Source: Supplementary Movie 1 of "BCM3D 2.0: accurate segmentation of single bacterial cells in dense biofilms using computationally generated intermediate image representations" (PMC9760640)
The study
The authors develop an image analysis pipeline, based on neural networks, to segment single bacteria in 3D fluorescence images of biofilms, and test whether the segmented cells can be followed over time.

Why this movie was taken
It goes with the low-time-resolution tracking test. Live Shewanella oneidensis MR-1 constitutively expressing GFP, attached to a poly-L-lysine-coated glass coverslip, were imaged in medium with 0.5 mM lactate by lattice light sheet microscopy. A 3D stack was taken every 5 min for 5 h, which fits the roughly 56 distinct frames; the caption itself gives no timing. Single panel, 3D rendering: fluorescent cells are grey-blue; a few selected cells are solid orange, blue, green, magenta or pink. By analogy with the matching figure, one colour should mark the same cell over time; how daughters are coloured is not stated. The white lines appear to outline the imaged volume. No clock or scale bar is visible; the authors model these cells as about 0.6 by 2 µm.

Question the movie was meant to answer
What does each selected cell do over time, and can it be followed in images taken 5 min apart?

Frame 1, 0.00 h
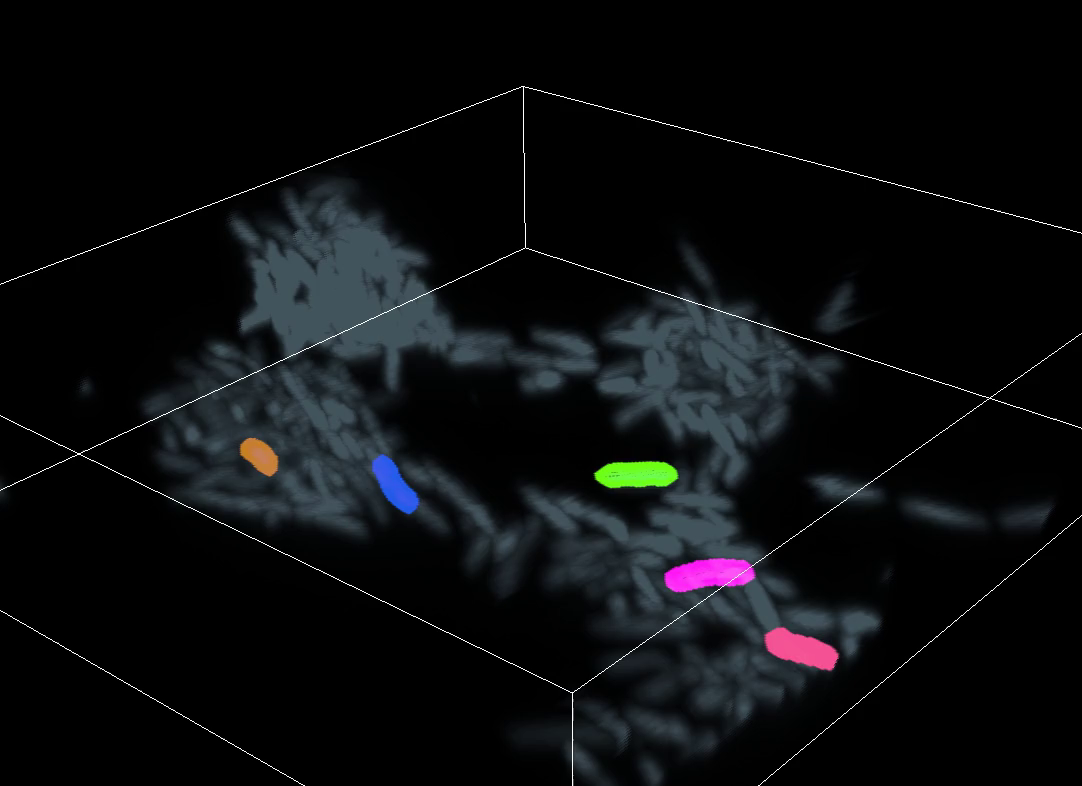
These are *Shewanella oneidensis* rods building a young biofilm on glass. In other work, cells of this species need MSHA pili to attach and are helped by their flagella (PMC3409153); the surface adhesin BpfA was needed for biofilm on plastic in one study (PMC4523816) but dispensable in another (PMC11395469). Here the positively charged poly-L-lysine also helps hold their negatively charged envelopes. Attached cells oxidise lactate for energy and carbon, elongate along their long axis, then divide at midcell, so colonies grow from within. A cell can also detach, or move by its single polar flagellum. The constitutive GFP fills the cytoplasm and reports where cells are, not a change in their physiology. The experiment asks whether individual fates (growth, division, movement or departure) can be read from snapshots 5 min apart, an interval probably short relative to a division cycle but long for a motile cell.

At the start, the population is patchy: one dense, apparently multilayered microcolony, several looser clusters, and thin bridges of cells between them. Some rods lie end to end, perhaps siblings still aligned after division. Of the five selected cells, one sits within a loose cluster, one at its margin, one beside open space, and two in another sparse cluster. The innermost looks shortest, perhaps newly divided or tilted in view; the longer ones may be nearer division, but none shows a clear midcell constriction. The view is low and oblique, so a rod pointing toward the viewer looks only about half its real length.

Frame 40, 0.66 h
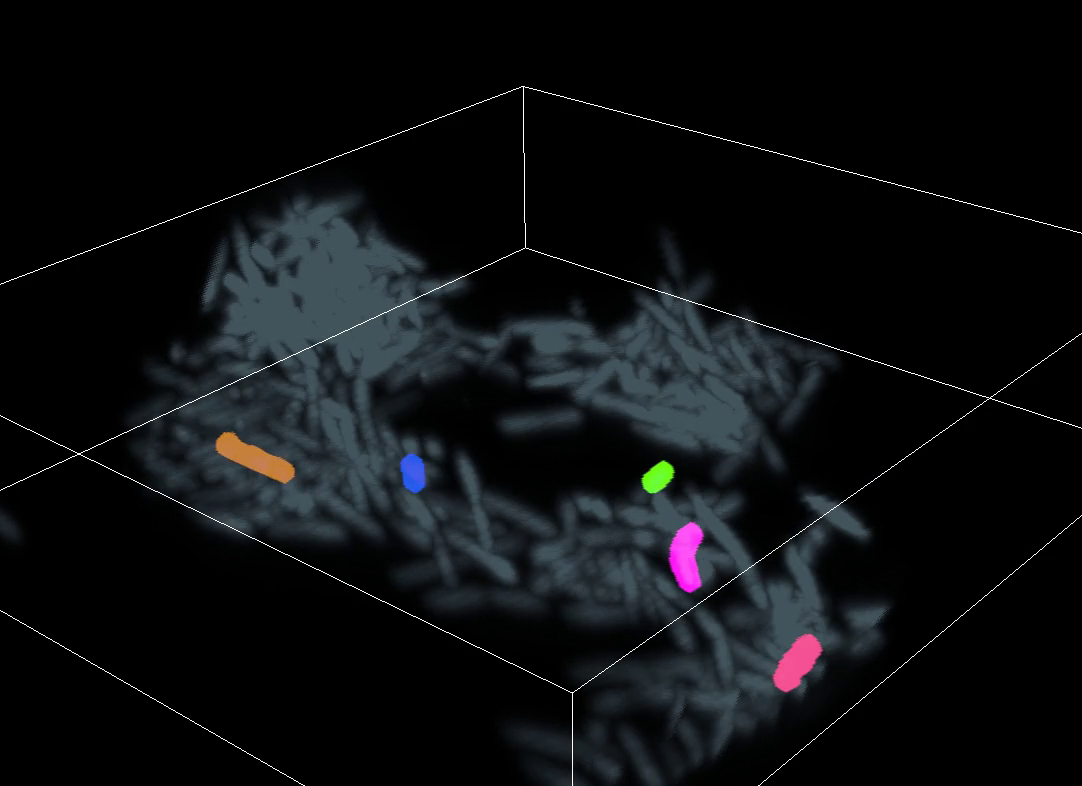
The attached cells grow and begin to divide while they reorient and exchange with the medium. The blue-marked cell comes to look about a third longer over the first half hour, partly because it swings. At about 0.56 h it drops to half within one interval, leaving the half nearer the microcolony marked. The green-marked cell halves similarly one interval later. Neither turns enough to explain the loss, so division with one daughter keeping the mark fits best, although no sister is identifiable and a switched mark is not excluded.

The orange-marked cell inside the loose cluster shortens, nearly doubles in apparent length within minutes, then lengthens by about a quarter more. The jump is too fast for growth, so tilt probably explains its initial shortness better than recent birth. The pink-marked cell swings gradually, as if held at one point. The magenta-marked cell, already bent, pivots toward the viewing direction, and that foreshortening alone accounts for its shorter look, so it has not divided.

Rods at the outer edge vanish and others appear in the central gap, some of them streaked by movement during the scan, consistent with detachment and arrival.

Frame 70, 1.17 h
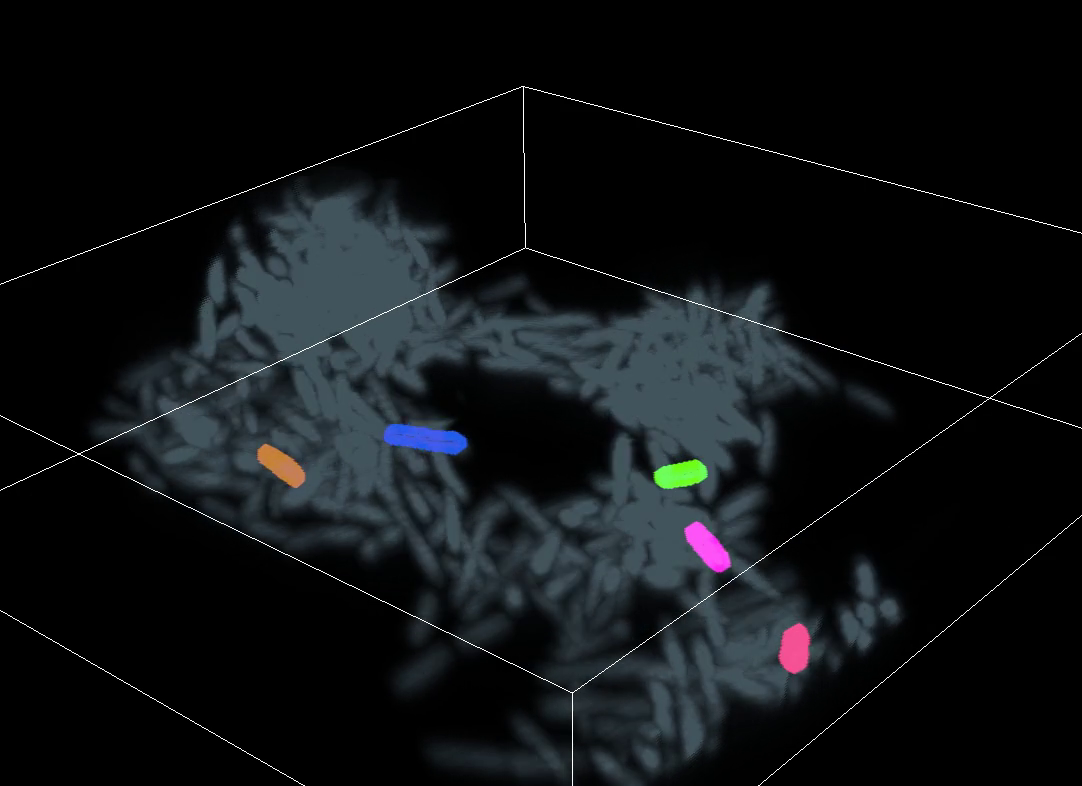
Marked cells are going through staggered growth and division cycles. The blue- and green-marked cells lengthen steadily after their earlier drop, which favours division over tilting or lost identity. Blue roughly doubles in apparent length in half an hour, but it also swings toward the open gap, so part of that gain is probably changed tilt.

The magenta-marked cell stays long and bent, then within one interval is replaced by a straight rod matching its lower half; its bend probably marked the division site. The orange-marked cell halves similarly later. In both, the mark apparently follows one daughter. The pink-marked cell shortens and recovers within minutes, too fast for growth, so its later shortening is ambiguous.

An unmarked rod isolated in the gap offers clearer evidence: one long cell becomes two short rods end to end, consistent with separating sisters. They then shift toward the green-marked cell and leave the gap. Meanwhile, the bridge between the microcolony and the neighbouring cluster fills in, probably through both growth and rearrangement.

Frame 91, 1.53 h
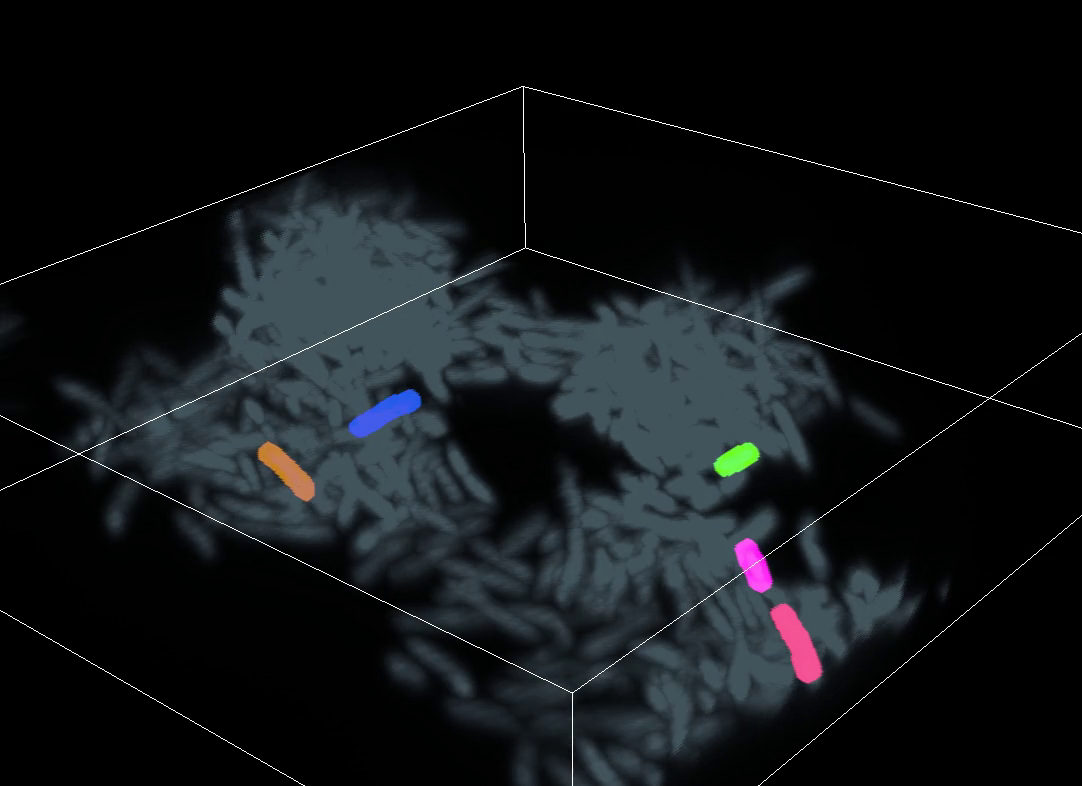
The community closes in on the open gap unevenly while individual attached cells grow at different paces. The cluster beside the green-marked cell advances gradually, but the blue-marked cell's side first draws back, so the gap briefly widens by about a quarter before ending roughly a sixth smaller. Growth within the clusters probably pushes cells outward, with arrivals and reorientation contributing; the green- and magenta-marked cells are displaced away from the gap, consistent with such crowding.

The orange-marked cell gives a clear growth record: it lengthens by about a third at almost constant position and orientation, strengthening the case that its earlier halving was a division. The blue-marked cell swings back and forth, and its apparent length dips when it turns toward the viewer; allowing for foreshortening, it keeps lengthening by about a tenth, so real growth probably supplied much of its earlier gain. The magenta-marked cell swings toward the viewing direction and back, perhaps held by its neighbours.

The green-marked cell lengthens slightly, then shortens as a short rod appears alongside, but a rod was already nearby, so division is unproven. The pink-marked cell lengthens, shrinks, then nearly doubles within minutes, too fast for growth: either it tilts or the mark has switched cells.

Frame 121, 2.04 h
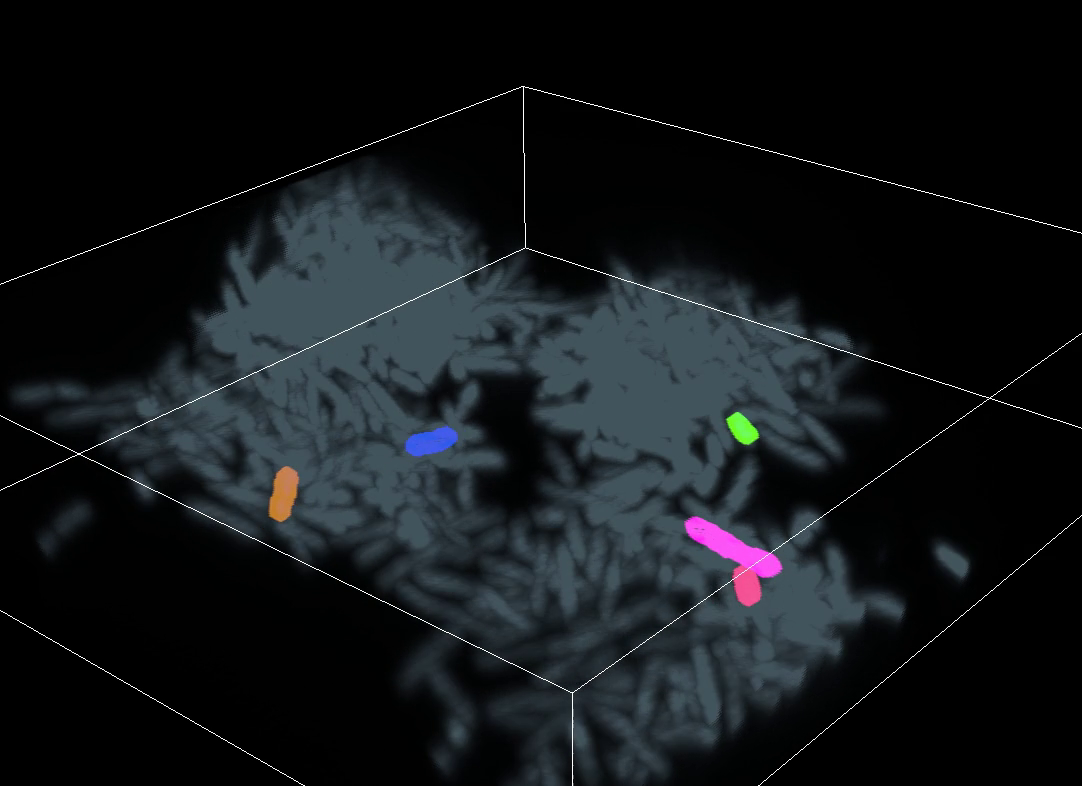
Two marked cells now complete division on separate schedules. The pink-marked cell, already long, develops a narrowed, kinked middle, and at about 1.73 h only a rod little more than half as long is marked, matching its half nearer the magenta-marked cell. In other bacteria, an FtsZ-guided septum makes such a midcell constriction, so septation is the likely process here. This also suggests that the cell's earlier apparent doubling came from a long cell tilting into view, though a switched mark is not excluded.

The blue-marked cell lengthens and then halves within one interval at about 1.82 h, some 1.3 h after its previous halving; allowing for its swings, it had grown fairly steadily between the two, which makes this the first nearly complete marked cycle. The mark follows its gap-side daughter, which moves toward the gap.

The magenta-marked cell swings broadside and looks much longer. Its last gain, about a quarter in one interval without turning, is too fast for growth and comes with a step near one end, so it may have tilted flat or been outlined together with a touching cell. The green- and orange-marked cells rotate toward the viewing direction and shorten unevenly, which fits a changed angle better than division. A loose rod at the community's edge changes angle and then vanishes, probably by detaching, while the gap keeps narrowing.

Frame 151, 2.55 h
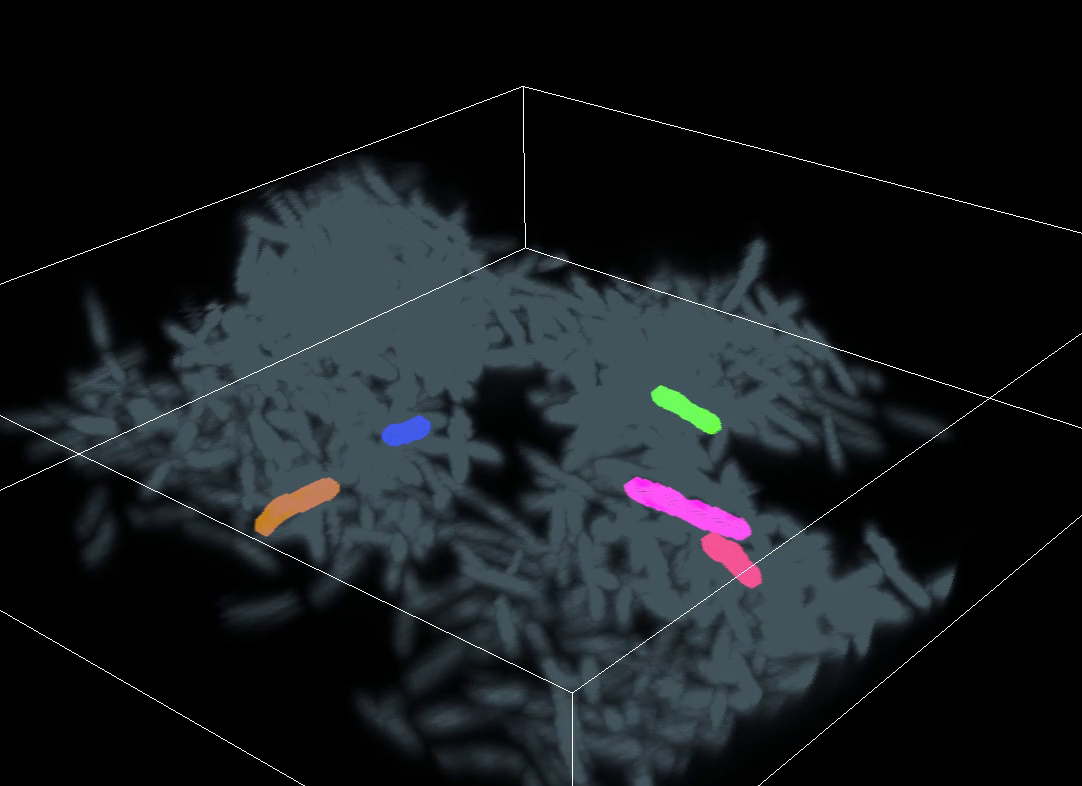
None of the marked cells clearly divides, and most of their lengthening is growth mixed with reorientation. The magenta-marked cell lengthens by about a quarter to become the longest marked rod, yet its earlier kink largely straightens instead of leading to separation. Its septation may be delayed, two sisters may still be joined, or two touching cells may share one outline. The pink-marked daughter nearly doubles in apparent length in half an hour, too much for growth alone, so it mostly lies flatter or emerges from behind the magenta-marked cell.

The green-marked cell roughly doubles in apparent length in about 15 minutes, then nearly plateaus, supporting the earlier reading that it had tilted. The orange-marked cell grows, then swings and gains about a third in one interval, again mostly reorientation. The blue-marked cell lengthens gradually but shortens by about a quarter at the end as it turns; tilt is likelier than another division so soon.

Late in the interval the green-, magenta- and pink-marked cells shift toward the gap. The blue-marked cell, on the gap's other side, shifts the same way and so away from it, and the gap keeps its size. Parts of the layer may slide together, but nearby unmarked patches that can be matched move less, so a linked mass is only a possibility. The bridge beyond the gap thickens, while loose marginal rods come and go; some look striped, probably from moving during the scan.

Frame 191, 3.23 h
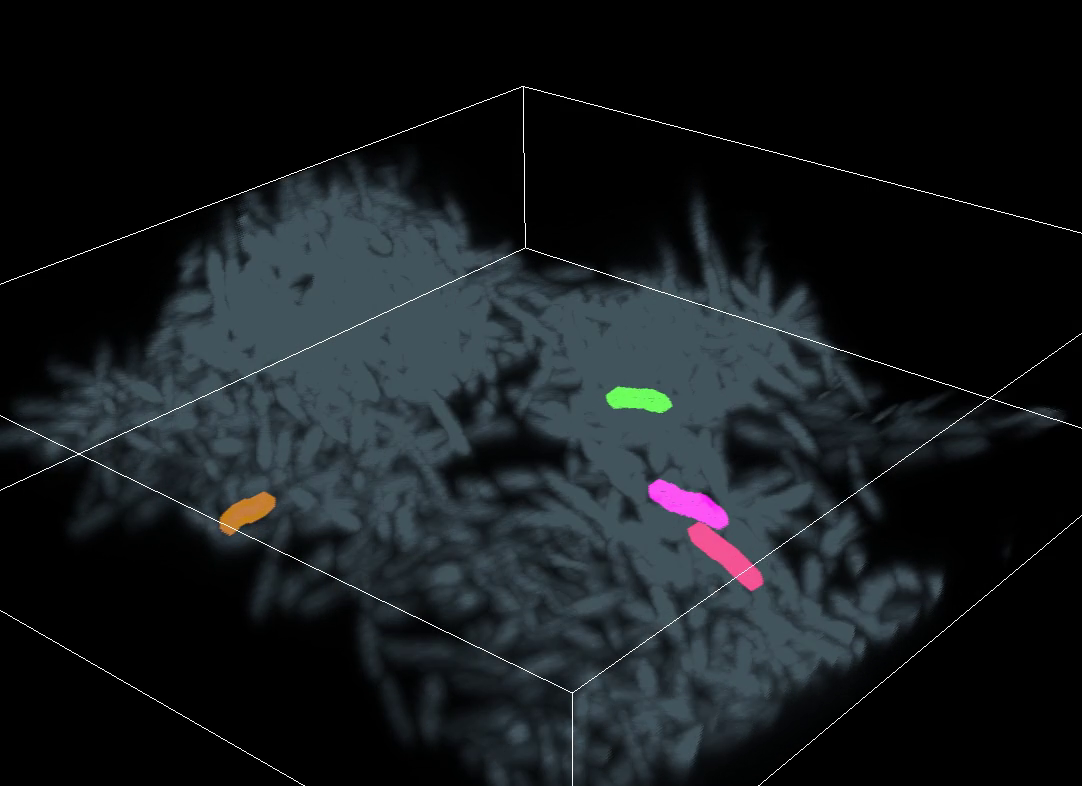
Division resumes, and three marked cells shorten one after another. The orange-marked cell goes first, leaving its outer half marked; the green-marked cell follows, keeping roughly its gap-side half. The magenta-marked cell narrows at its middle, then is replaced by a rod a little over half as long, so its earlier kink may have marked a slow septation or a contact between two cells. Green then lengthens by nearly two thirds in under 30 minutes, more than growth alone should give, so it was probably tilted at first. If the marks are right, the time since each cell's last probable division is about 1.6 h for orange, 2.0 h for magenta and 2.1 h for green. In other work, shaken cultures on lactate doubled in about 1.5 h (growth rate 0.45 per hour, PMC5981069), so these values are plausible. Orange's later brief shrinkage recovers too quickly for growth, so it probably tilted or the mark passed between neighbours.

The blue-marked cell swings into the gap among loose rods, and then its mark is gone. It may have detached, perhaps by swimming, but tracking may simply have failed, as unmarked rods remain nearby. Striped rods crossing the gap beforehand suggest cells there are weakly held and moving. Meanwhile cells bridge the gap's far end and fill the ground between clusters, through growth, rearrangement and perhaps arrivals.

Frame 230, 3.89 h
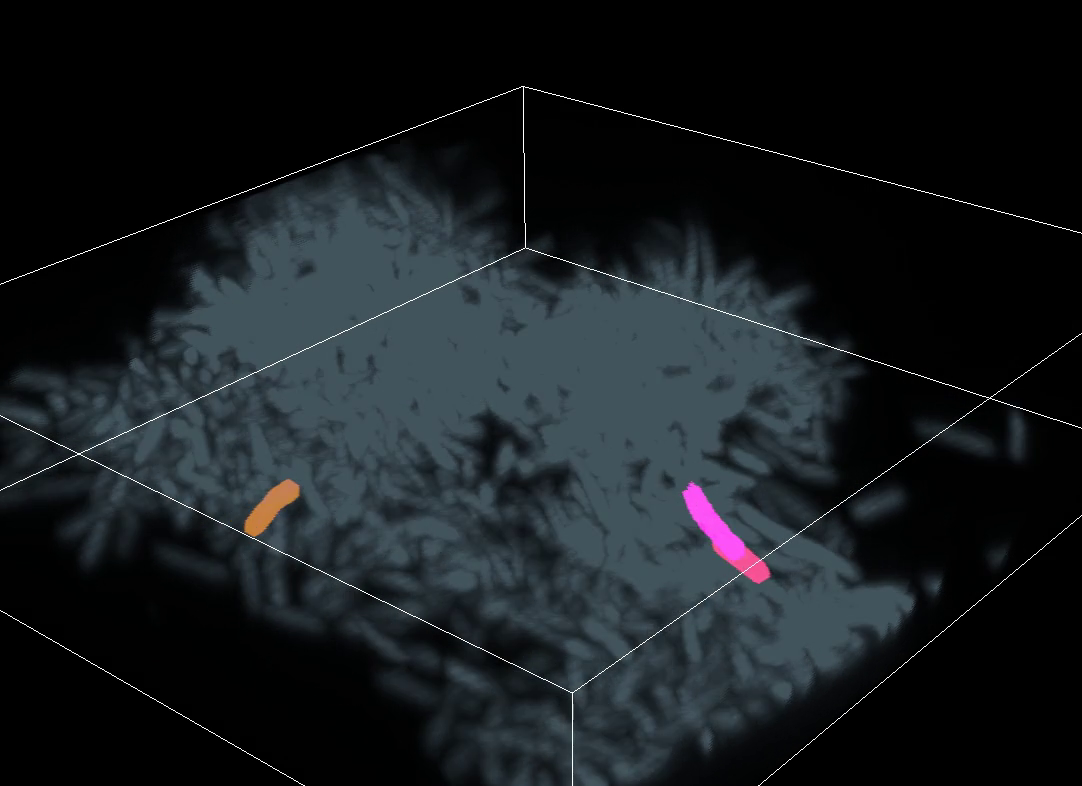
The community is joining into a continuous mat: the dense microcolony and the green-marked cell's former cluster merge across their bridge, leaving the central gap a small pocket about a third of its area at the start of this interval. The pocket widens briefly before shrinking again, and striped rods appear beside it, so cell movement and rearrangement probably contribute alongside growth.

The magenta- and pink-marked cells become close neighbours. Magenta slides toward pink, they lie side by side, then pivot across one another and end overlapping almost end to end. Their apparent lengths rise and fall within minutes, including magenta's temporary halving, so tilt or one cell hiding the other explains this better than division. The notch beside them, on the side away from the central pocket, fills with roughly parallel rods, suggesting that crowding aligns cells.

The green mark disappears early, as nearby cells shift. Because that cell lay among packed neighbours, lost tracking is likelier than detachment, though neither is excluded. The orange-marked cell swings toward the viewing direction, shortens briefly and recovers. It ends about an eighth longer in view, and probably about a quarter longer once foreshortening is allowed for, so it is growing without a convincing division.

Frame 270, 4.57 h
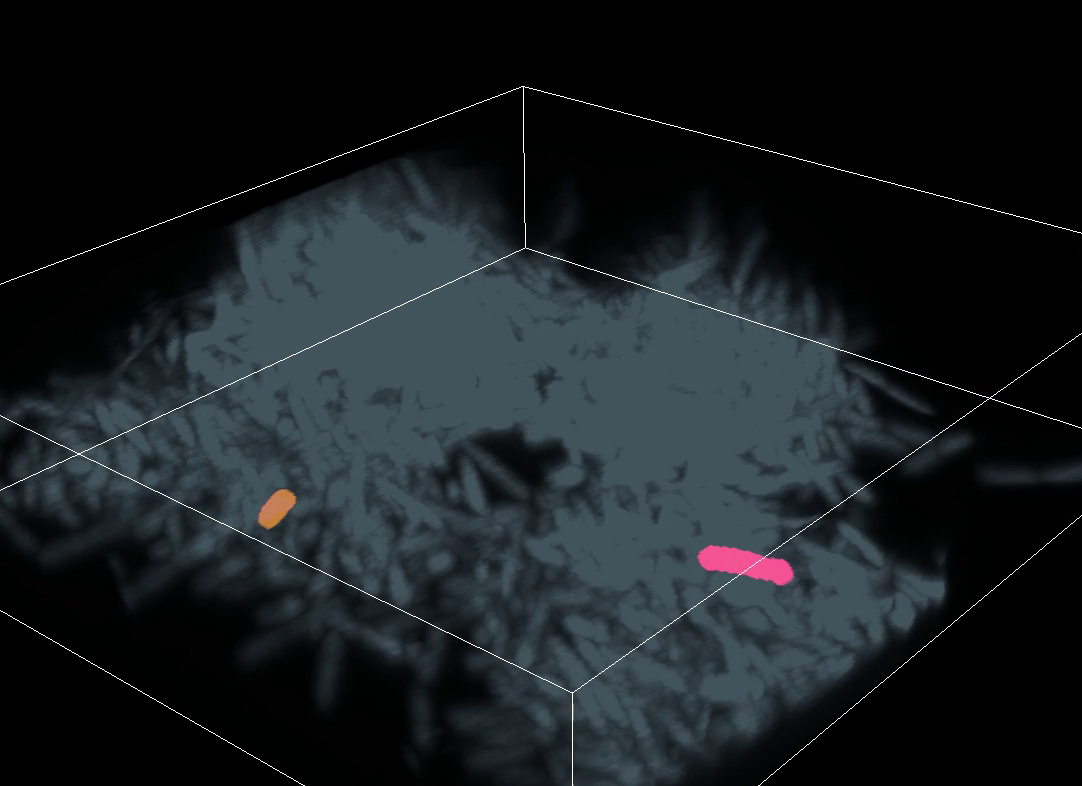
The orange-marked cell probably divides again. It lengthens slightly, then halves within one interval at about 4.27 h. The marked half, roughly the inner one, remains short and nearly in place. Unlike its earlier brief shrinkage, this shortening persists, fitting division better than tilt; it comes about 1.6 h after the previous probable division, the same spacing as before, although no sister is identifiable.

The magenta-marked cell shortens by about a third beside the pink-marked cell, then regains over a quarter in some 17 minutes. That recovery is too fast for growth alone, so tilt or partial hiding behind its neighbour probably contributes, though division is not excluded. Its mark then disappears among packed neighbours, so lost tracking is likelier than departure. The pink-marked cell rotates and gains nearly half its apparent length within minutes, too fast for growth; it probably lies flatter, or its mark now covers another cell or part of one.

The central pocket widens, shrinks and widens again to about twice its earlier area, and ends somewhat narrower with loose rods lying inside, so closure is reversible. Cells there probably remain mobile while the surrounding mat stays joined.

